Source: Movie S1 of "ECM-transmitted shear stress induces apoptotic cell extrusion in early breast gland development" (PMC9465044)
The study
The authors built a magnetic device that shears an ultrasoft hydrogel (EHS gel, Geltrex) from above, and use it to test how spheroids of the human breast epithelial line MCF10A, embedded in the gel at different stages of development, respond to mechanical strain.

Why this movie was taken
It follows one spheroid grown for 3 days, a poorly developed stage, during long-term cyclic strain (0.2 Hz, sled moved 5 mm to either side of neutral, 22 h). A separate movie shows an unstrained control. The cells express RFP-LifeAct (red), which labels the actin cytoskeleton; nuclei, gel and basement membrane are not shown. It is a single panel, confocal, at the equatorial plane of the spheroid, one image every 30 min for 22 h. The clock at top left is in hours:minutes. Scale bar 50 µm.

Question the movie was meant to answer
Do the shape and organisation of the cells in a young spheroid, as seen by actin, change during 22 h of cyclic shear strain, and if so, how and when?

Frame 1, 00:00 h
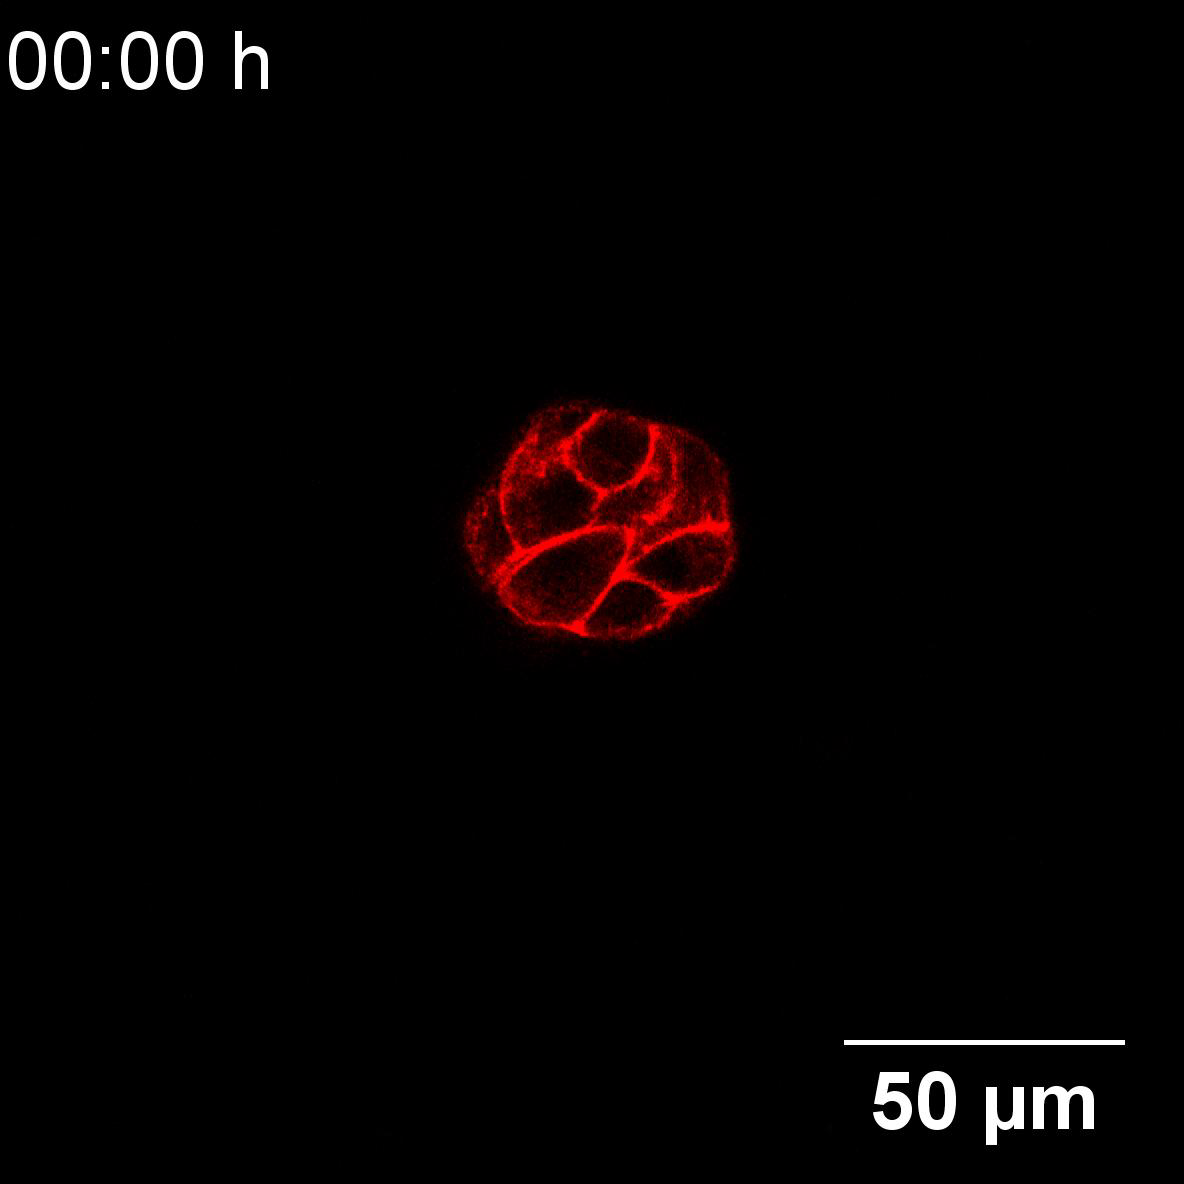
MCF10A cells build a small model of a breast gland: in EHS gel they are known to proliferate into a ball, deposit a laminin- and collagen IV-rich basement membrane, polarise, and later hollow out a lumen. Actomyosin cortices set each cell's shape, cadherin junctions couple neighbouring cortices, and integrins link the outer cells to basement membrane and gel. Shearing the gel every 5 s should load this chain from the outside. With an image every 30 min, the movie can report accumulated remodelling but not the response to single cycles. At day 3 the basement membrane, unseen here, is probably still thin, so the cells may be poorly shielded and also poorly confined.

At the start the spheroid is a compact, cohesive cluster just under 50 µm across, with roughly eight or nine cell profiles in this plane and no obvious lumen. LifeAct is strongest along cell–cell contacts and where several cells meet, consistent with junctional actin, though two apposed cortices also add their signal. The gel-facing edge is weaker, smooth and rounded, with no protrusions into the matrix. Cells differ in shape and are not radially arranged, as expected of an immature spheroid. One nearly circular cell at the periphery may be rounding for mitosis, but without a nuclear marker this is a guess.

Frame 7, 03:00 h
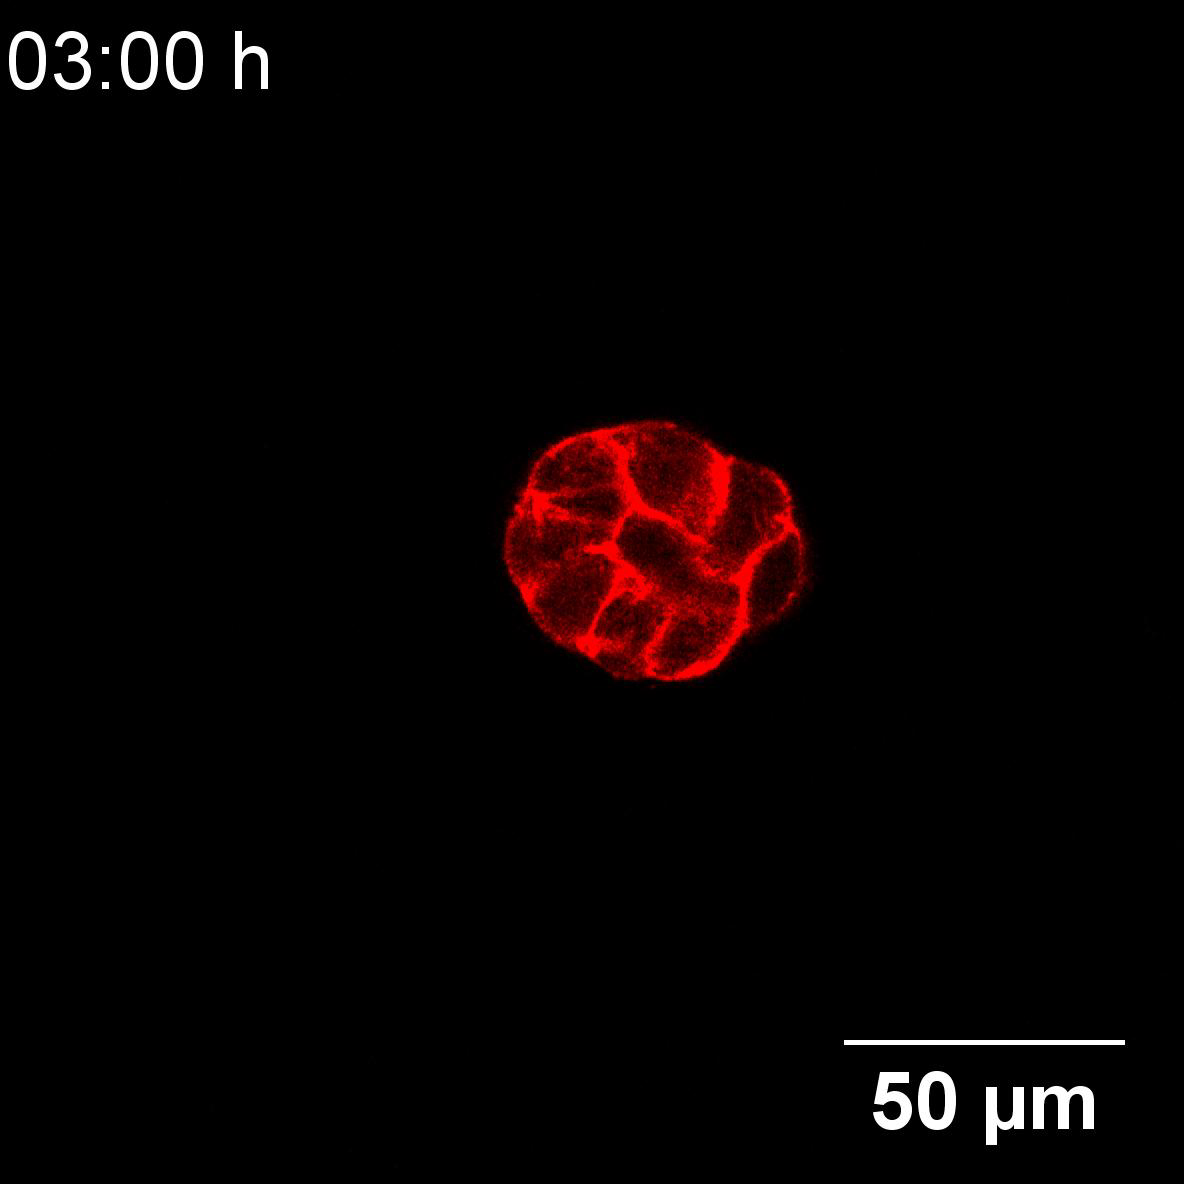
The young spheroid behaves as a fluid but cohesive tissue: its cells stay tightly joined while their arrangement in this plane is replaced almost completely every half hour, so no cell can be followed with confidence across the interval. MCF10A spheroids at this stage are known to rotate, with cells crawling on their basement membrane. At the speeds reported, tens of minutes would carry a new set of cells into the section, so rotation is probably a large part of this, perhaps with neighbour exchange. The study's unstrained control spheroid also turns during these hours, so motion by itself is not a strain response.

The gel-facing surface is already active at 02:00: a faint, speckled LifeAct veil about 10 µm wide lies outside a thick actin edge on one flank, either a thin protrusion or a grazed cell surface, and it is gone by 03:00.

Round profiles turn up at several peripheral sites, which could be one carried cell or several; mitosis remains unproven. By 03:00 the section is slightly wider, about 53 µm, with more profiles, and several outer cells surround a central one. That centre still holds diffuse LifeAct, so it is probably a cell rather than a lumen. No cell invades the gel.

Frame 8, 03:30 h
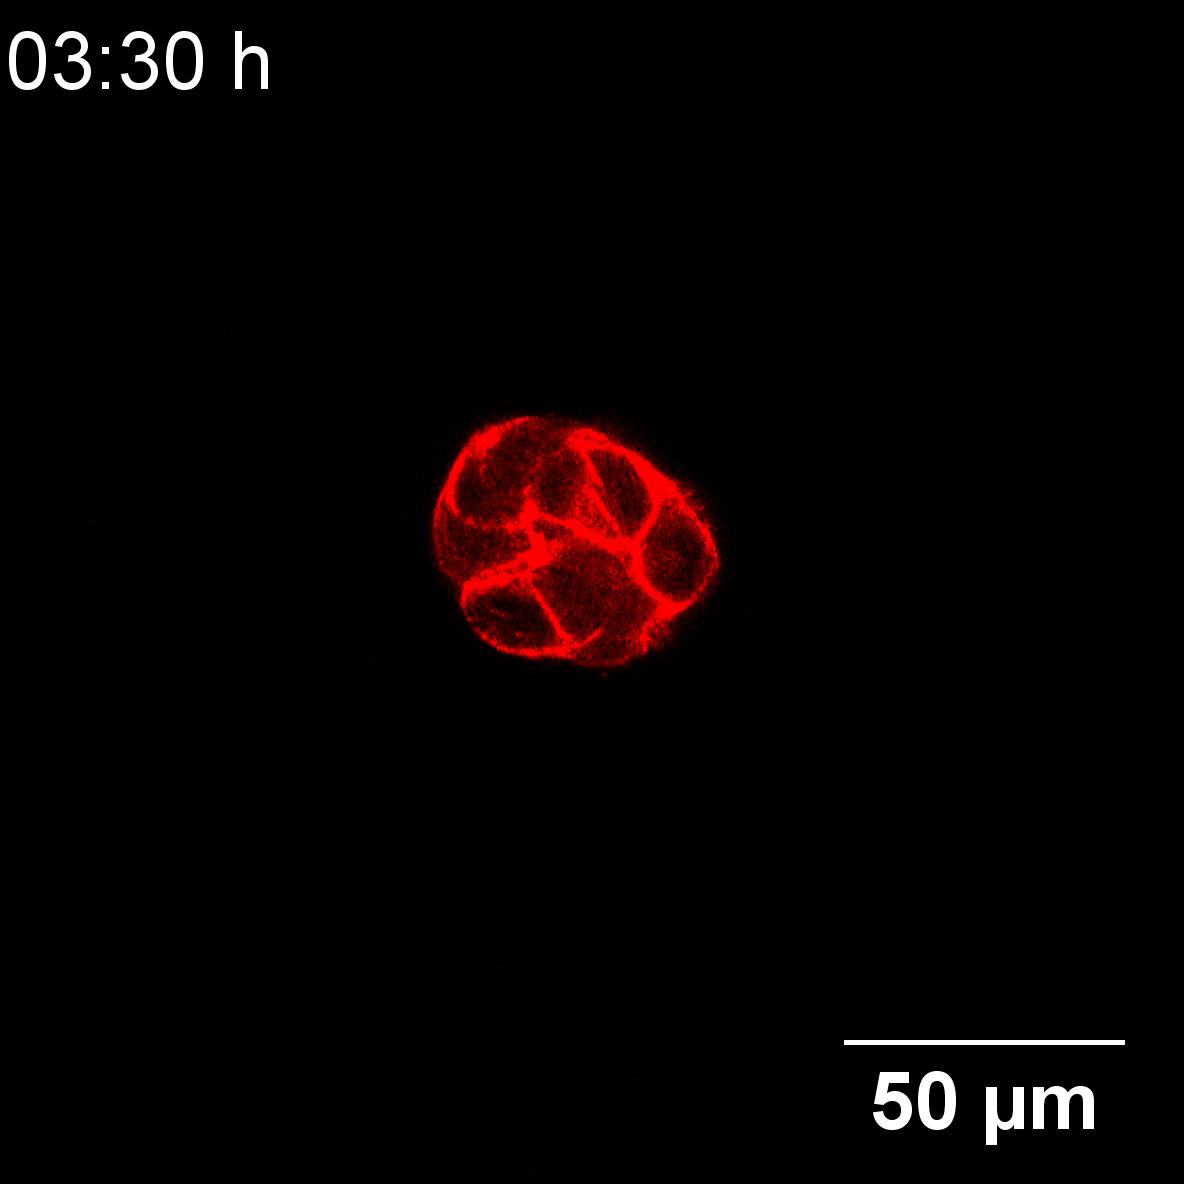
The spheroid's outer cells engage the gel again, now with spikes. LifeAct thickens into a strong band along one flank, and a fringe of short, fine spikes, a few µm long at most, projects from it and from a neighbouring patch where the edge was smooth at 03:00. These are probably filopodia or retraction fibres, small actin bundles probing or peeling off the matrix; a graze through a ruffled cell surface could look similar. The veil at 02:00 means this is not the first such activity, and the unstrained control carries a speckled surface fringe of its own, so the spikes cannot be read as a reaction to shear. One frame cannot show whether they last, and no cell body has left the cluster.

The whole spheroid sits about 14 µm from its previous position, with the spiky flank on the trailing side. It has been jumping back and forth by similar distances along the same axis since 02:00, so this is carriage by the gel or stage, not migration. Inside, the section is again replaced, now about seven or eight profiles joined by thick actin-rich contacts, and its width, about 51 µm, is nearly unchanged. Cohesion therefore holds while the gel-facing cortex changes.

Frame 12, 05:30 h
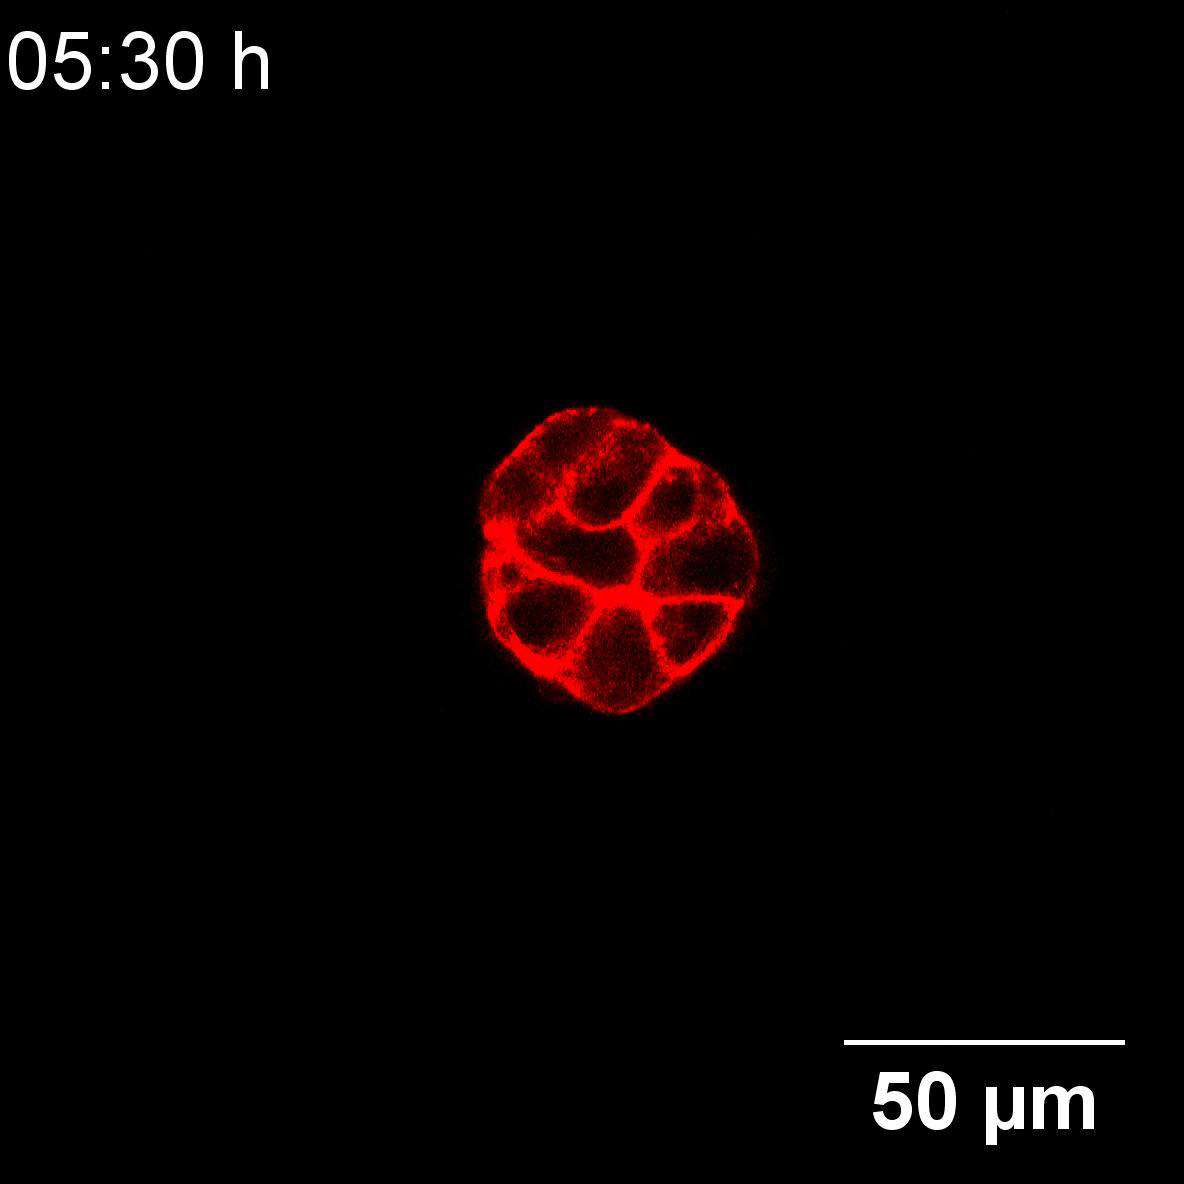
The spheroid now shows coherent rotation. Between 05:00 and 05:30 most cells keep their neighbours while the ring of outer cells turns clockwise around an elongated inner cell by roughly 20°, or about 9 µm at the rim. That is close to speeds reported for rotating MCF10A spheroids, where crawling on the basement membrane drives the turning. It corrects the earlier view that no cell can be followed, and the cyclic strain has evidently not stopped rotation. Earlier in the interval the section changed too much for secure tracking, perhaps because the axis tilted.

The engagement with the gel was transient. At 04:00 and 04:30 a faint LifeAct veil, up to about 12 µm long, lay outside a thick actin band, either a thin protrusion or a grazed cell surface. By 05:30 the edge is mostly smooth, so there is no invasion.

Wedge-shaped cells converge on an actin-rich vertex seen since 04:30, with no lumen there. The section now holds about ten profiles and measures about 49 × 54 µm; growth or a changed cutting level could explain this.

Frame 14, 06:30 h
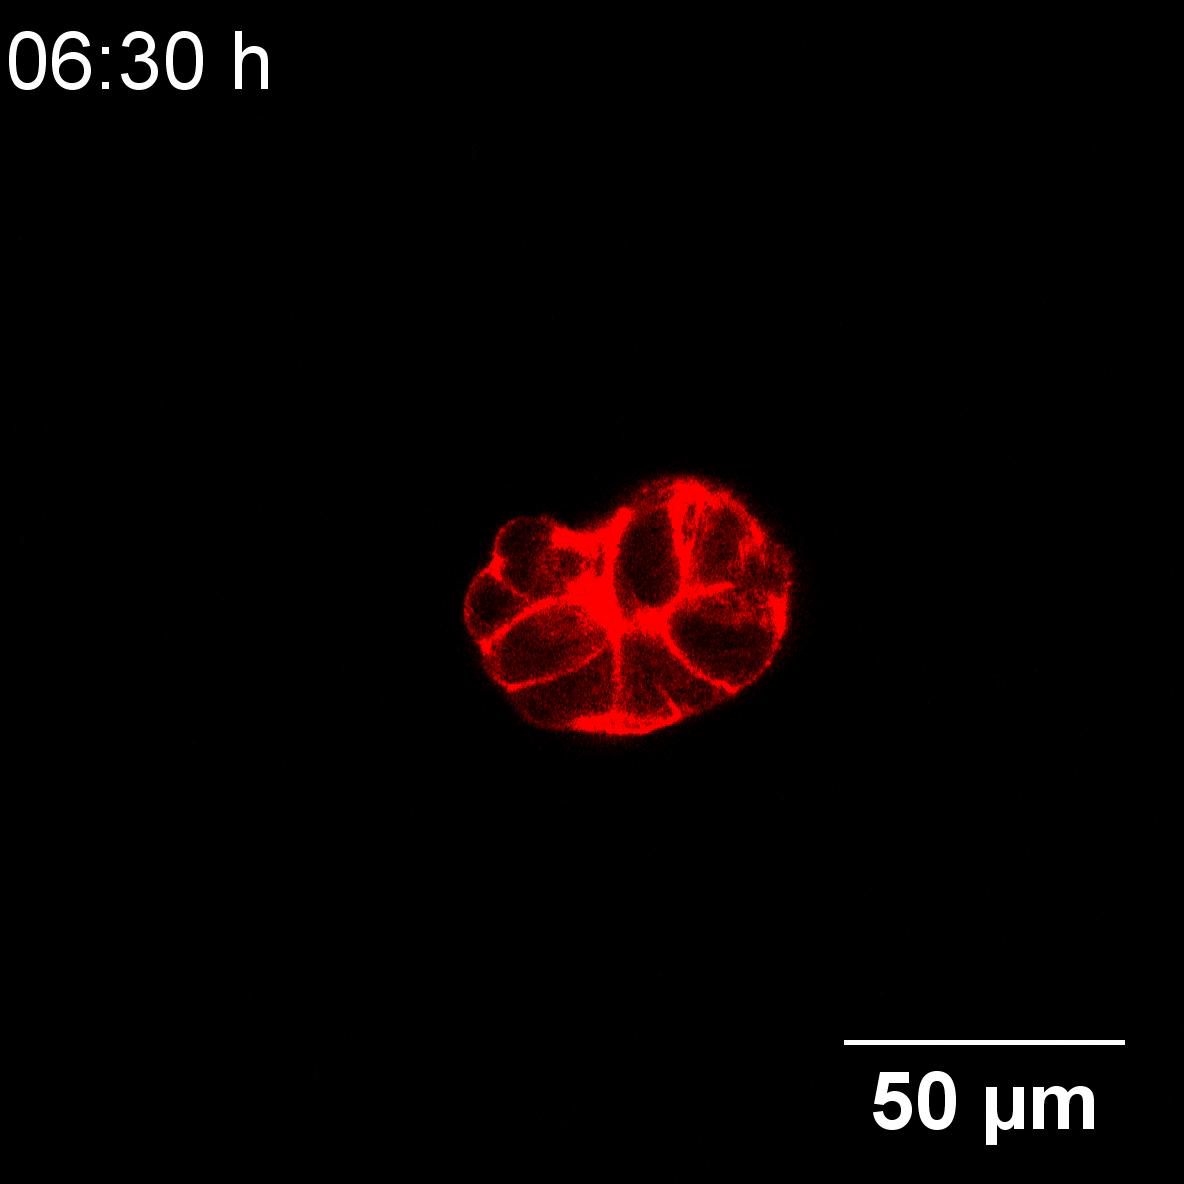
The spheroid loses its round shape: it lengthens and its surface folds inward. The section goes from about 49 × 54 µm to roughly 58 × 46 µm over the hour, and the cleft is clear only by 06:30. Dense LifeAct lines the cleft and runs into the central vertex, now thicker, with cells arranged around it like a rosette. Actomyosin there may be pulling the surface inward while small neighbouring cells bulge outward. Alternatively, rotation or tilt may have brought an existing groove into the plane, and overlapping cortices would also add signal.

Rotation probably continues clockwise. An elongated cell beside the vertex, if it is the same one throughout, swings from lying across the spheroid to pointing toward its surface. The vertex may be an early apical site, but it is filled with actin and no lumen is visible. A thick actin patch also appears on the gel-facing edge opposite the cleft. All cells remain joined and none enters the gel. Strain could contribute, but only later frames and the control can test that.

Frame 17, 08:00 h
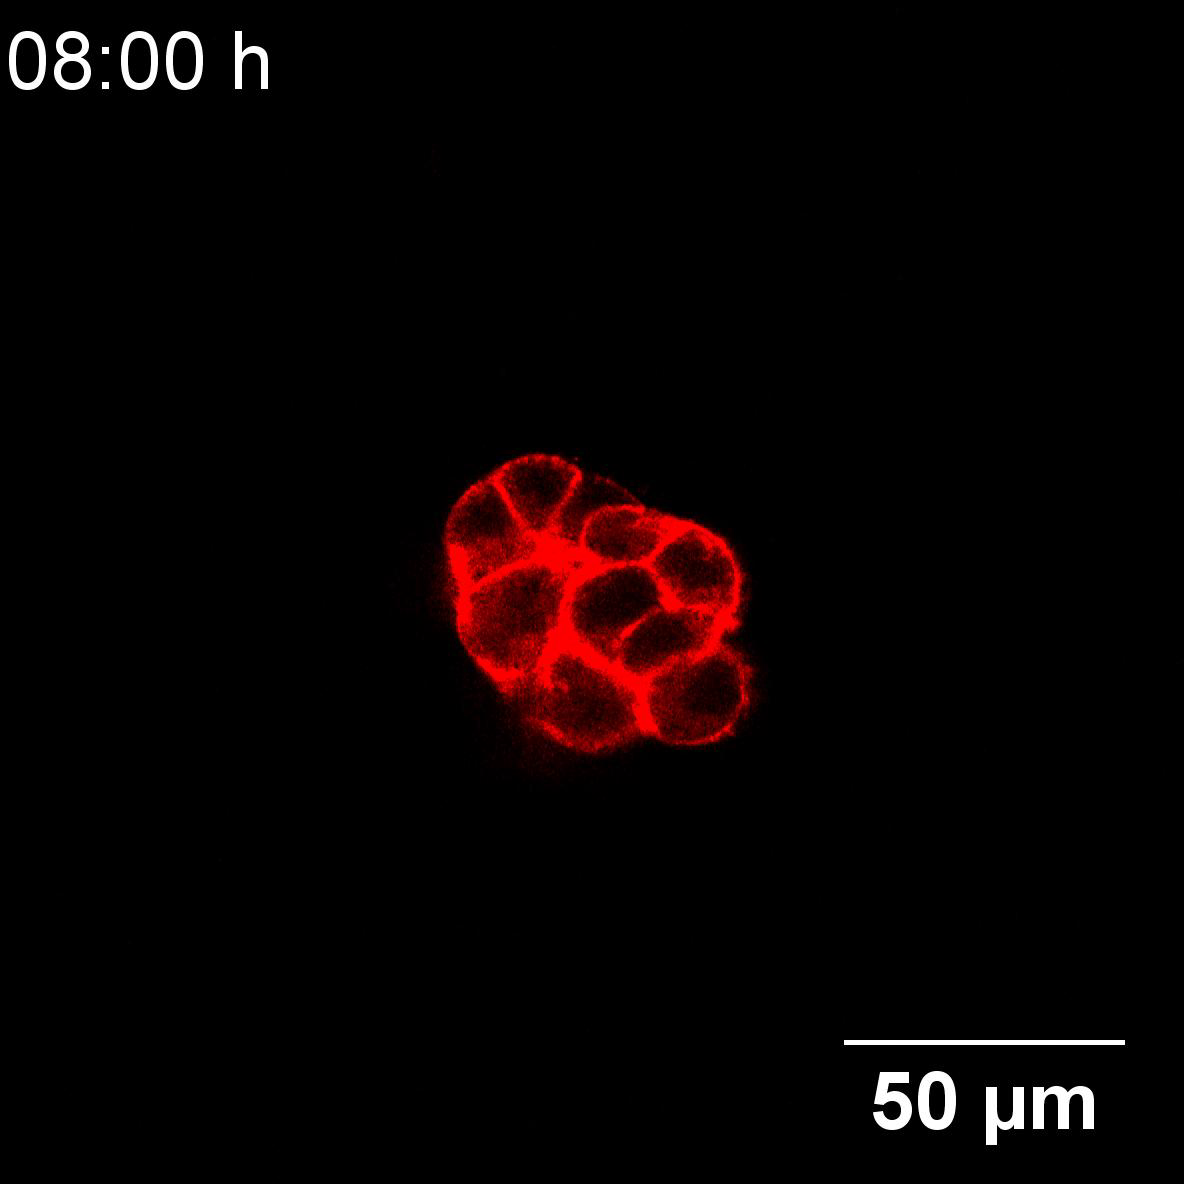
The spheroid becomes lobulated, shifting its load-bearing actin from a compact central vertex to a seam between groups of cells. The cleft is shallow by 07:00 and cell profiles occupy the site by 07:30, so it was not a lasting inward fold. The opposite edge patch also thins. The inner cell beside the vertex is now enclosed by neighbours, and the vertex stretches into a thick LifeAct seam along its flank. The rosette loosens without opening a lumen.

By 08:00 the section measures roughly 64 × 47 µm. Outer cells bulge between actin-rich contacts, suggesting rounded, tense cortices, perhaps with weaker confinement at the gel-facing surface; tilt could contribute. A wedge-shaped cell at the rim seems to be squeezed inward between two neighbours, possibly a neighbour exchange. Clockwise turning is now uneven: some outer cells advance perhaps 20° while a bulging one barely moves. The whole spheroid shifts about 10 µm and returns, more likely gel movement than migration. No cell detaches.

